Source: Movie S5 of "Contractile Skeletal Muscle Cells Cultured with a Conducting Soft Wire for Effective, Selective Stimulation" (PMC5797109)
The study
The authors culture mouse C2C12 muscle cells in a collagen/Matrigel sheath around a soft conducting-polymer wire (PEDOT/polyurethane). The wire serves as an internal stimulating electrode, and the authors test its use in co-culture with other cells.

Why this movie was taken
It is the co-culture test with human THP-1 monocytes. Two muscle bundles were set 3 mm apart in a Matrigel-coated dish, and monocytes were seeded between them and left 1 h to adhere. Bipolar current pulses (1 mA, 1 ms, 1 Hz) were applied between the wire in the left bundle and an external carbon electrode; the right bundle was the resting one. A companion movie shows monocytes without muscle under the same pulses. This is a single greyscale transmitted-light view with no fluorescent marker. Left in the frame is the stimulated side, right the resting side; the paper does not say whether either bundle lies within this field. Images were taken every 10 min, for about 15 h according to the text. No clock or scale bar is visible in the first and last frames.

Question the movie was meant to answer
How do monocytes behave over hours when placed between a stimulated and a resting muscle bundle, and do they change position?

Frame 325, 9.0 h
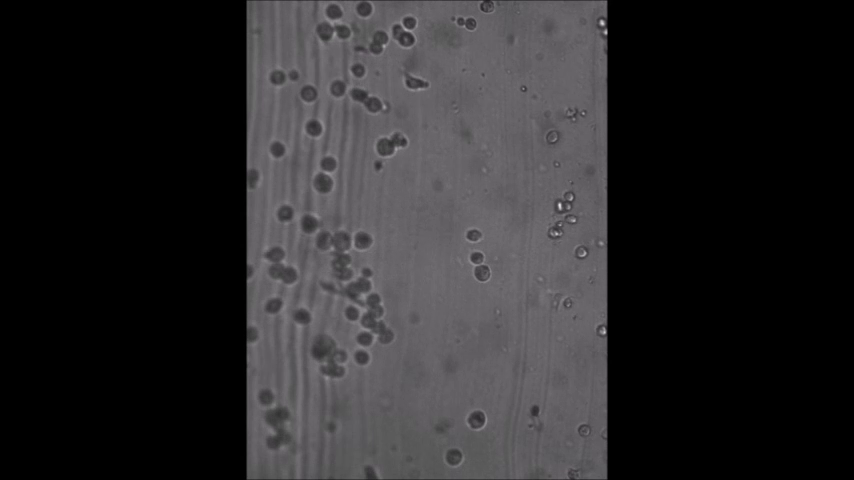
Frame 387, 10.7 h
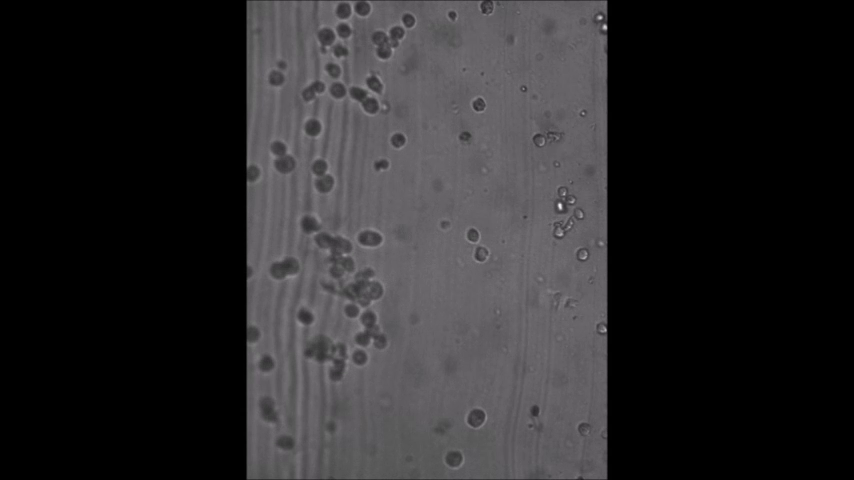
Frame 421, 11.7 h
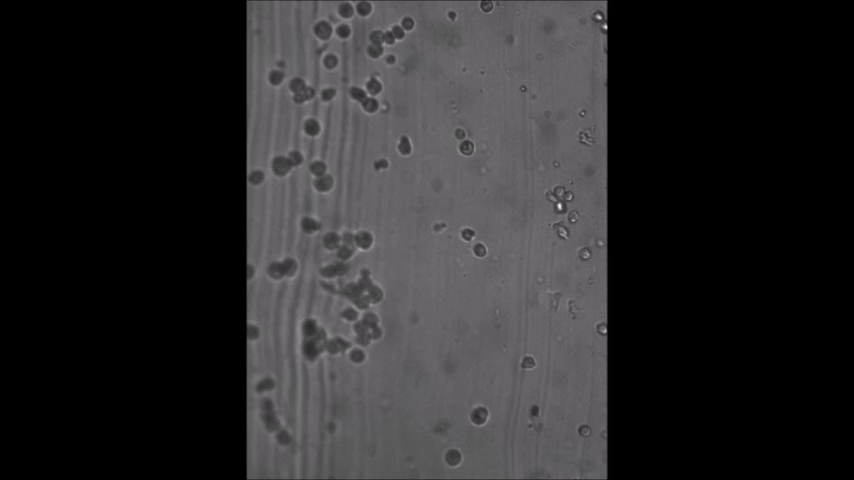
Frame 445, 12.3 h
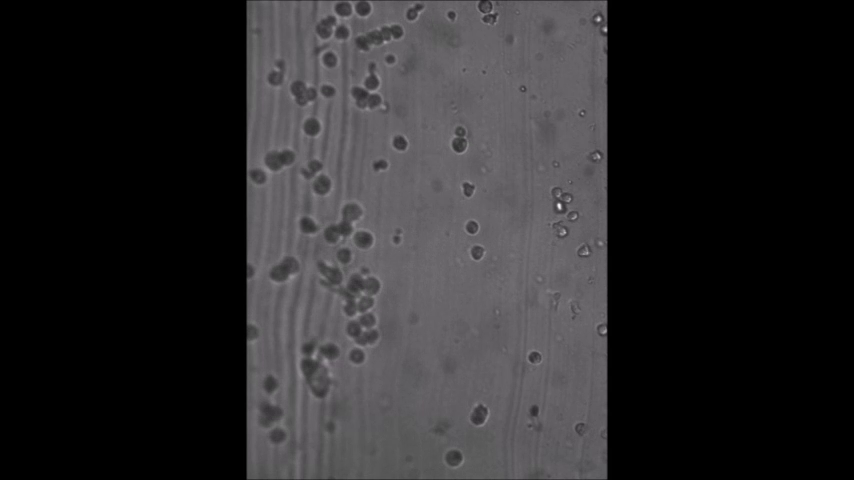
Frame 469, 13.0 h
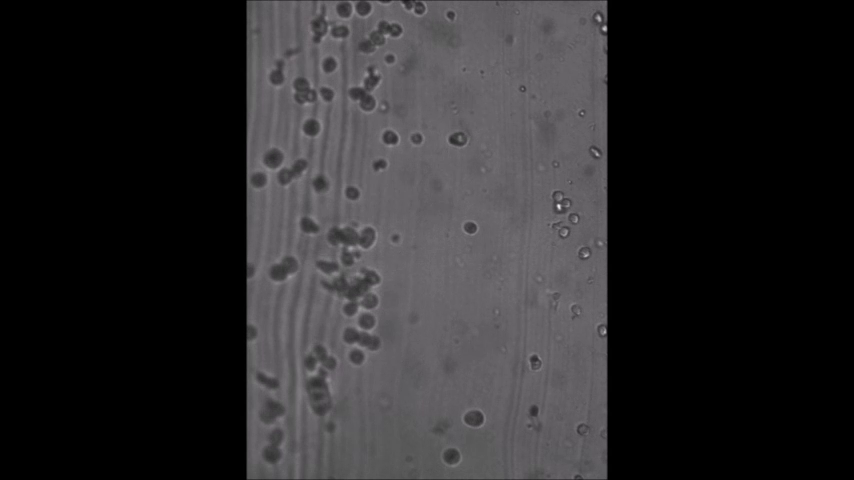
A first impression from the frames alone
A spot occupied by an anchored monocyte for about 10 h empties right after a ragged cell touches it, and the two leave in opposite directions. Seen: a bright-rimmed monocyte occupies the same spot in every sheet image from 0.0 to 10.3 h. At 10.7 h the ragged body is against it. By 11.1 h the ragged body sits on the old spot and the monocyte is about five diameters nearer the stimulated side. From 11.6 h the ragged body reverses toward the resting edge. The notes recorded the two moves separately, not as one collision. Inference: contact may trigger release of adhesion and repolarisation away from the partner, as in contact inhibition of locomotion. The ragged pair that split at 8.3 h, with members going opposite ways, is a possible second case. The ragged body later turns granular, so it may instead be a sick cell that only displaced its neighbour, and the timing could be chance.

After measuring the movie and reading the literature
Long-parked monocyte leaves after a crowded bump
One immune cell that had sat still for hours moved off within about 20 minutes of being touched by a ragged neighbour, but a third cell was touching it too, and across the film 13 of 16 such touches moved nothing, so chance or jostling explains it at least as well as a contact signal.

A contact signal is not shown here: the matched test that the claim needs came out inconclusive, and the imaging that could settle cause (1 min or faster, labelled adhesions) does not exist for this movie.

What is seen is one event. A round monocyte on the resting side keeps its spot within a few pixels from at least 1.7 h to 10.3 h while nearby specks stay still. A ragged motile cell, which entered from the right edge near 8.3 h, comes close. At 10.5 h the parked cell has shifted about half a diameter away from it, at 10.67 h they touch, at 10.83 h the ragged cell is on the old spot and a round cell is well to the left, about six diameters away by 11.0 h. The ragged cell lingers about 40 min, then goes back right.

It is not a clean two-cell collision. An exposure the first reader lacked, 10.5 h, shows a second round cell of equal size against the parked one's other side. Which cell ran left cannot be settled. The ragged cell had nearly touched at 10.17 h without effect, and the suggested companion case at 8.3 h is not a clean split.

I then scored 16 isolated parked tracks. Of 16 contact episodes, 13 moved nothing, 2 were followed by departure and 1 by a slow shift. Eight cells left untouched. Departure after contact (12.5%) exceeds the untouched rate per matched window (3.9%), but not significantly (p = 0.16; 0.056 with slow shifts; 0.49 or 0.20 without the focal site, which was picked for being striking). Crude automated counts give nearly equal rates in S5 (3.2% and 2.8%); in S6 the rate is higher with contact (3.0% and 1.7%), but that field is too clustered to use. A strong, regular release on touch is thus unlikely for these cells; a modest one stays open.

My inference is that the cell left by coincidence or was jostled, then ran the way active cells in this dish usually go (Fig. 5c). Contact inhibition of locomotion is known in fly macrophages, though not seen there against a static cell, and adhesion loss at contacts is known in neural crest. At most, one human monocyte event with a parked partner would be new. The source paper reports that most cells stayed, perhaps by strong adhesion, and I found no collisions in its text, Figs 5 and 6 or supplement.

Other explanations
1. Contact-triggered release or contact inhibition of locomotion, about 12%. For: timing, opposite exits in 1 event, rate numerically higher after contact. Against: 13 of 16 touches moved nothing; no significant excess; the ragged body stayed 40 min on the spot before turning; the leaver parked against another body afterwards; in fly macrophages repulsion was not seen on collision with a static cell (PMC4398973). Separation angles and release timing need imaging at 1 min or faster, so could not be tested.
2. Identity swap: the third round cell bumped, replaced or is the one that left, about 12%. For: touching at 10.5 h, gone at 10.67 h. Against: no clear origin or destination; a small dark body appears at (465,137) at 10.67 h but is smaller.
3. Division of the anchored cell at 10.5 h, about 4%. For: two similar round cells. Against: each is as large as the single cell before, no mitotic swelling, no persisting sister.
4. Dying ragged body, about 2% as a separate account; it is motile and looks rounder at 12.3-13 h.
5. Drift, focus or codec artefact: excluded for the core event.

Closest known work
PMC4398973 (passages opened), nearest: fly macrophage collisions with synchronous repulsion. Same: macrophage-lineage cells part after contact. Differs: both partners migrating, in vivo, sub-minute imaging; not seen against a static cell. Left as new: at most one human THP-1 event with a parked partner. 
PMC5988567 (passages opened): neural crest cells lose matrix adhesions near the contact from 30 s after collision. Same: proposed mechanism. Differs: cell type, imaged adhesions. 
PMC2855346 (passages opened): THP-1 cells and monocytes rapidly reverse polarity when a chemoattractant gradient reverses. Same: cell type. Differs: not contact. 
PMC8321020 (not opened; abstract): method to analyse macrophage motion after contact. 
The searches showed no THP-1 contact-release paper.

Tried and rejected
- A check returned no output; rerun more simply in a check.
- Ring diameters at u64-u65 failed and were not used.
- My first draft counted about ten unmoved contacts and called the rates equal. Full strips of 16 parked tracks and a matched test replaced that: the rate after contact is numerically higher, so 'not supported' became 'cannot tell'.
- Limits of that test: one unblinded scorer, sites picked by eye, 10 min sampling, contact by apparent touching. The initial pairing of site K (0-12) and the runner parked against a small body (66-76) were left out as not fresh contacts.
- S6: automated 157/5166 interval losses with contact, 50/2861 without; 15 of 130 contact onsets followed by loss. The with-contact rate is higher (3.0% vs 1.7%), which runs against my reading, but the montage shows clusters, debris and edge artefacts, so I draw nothing from it.
- Codec ghost as the third cell: rejected.

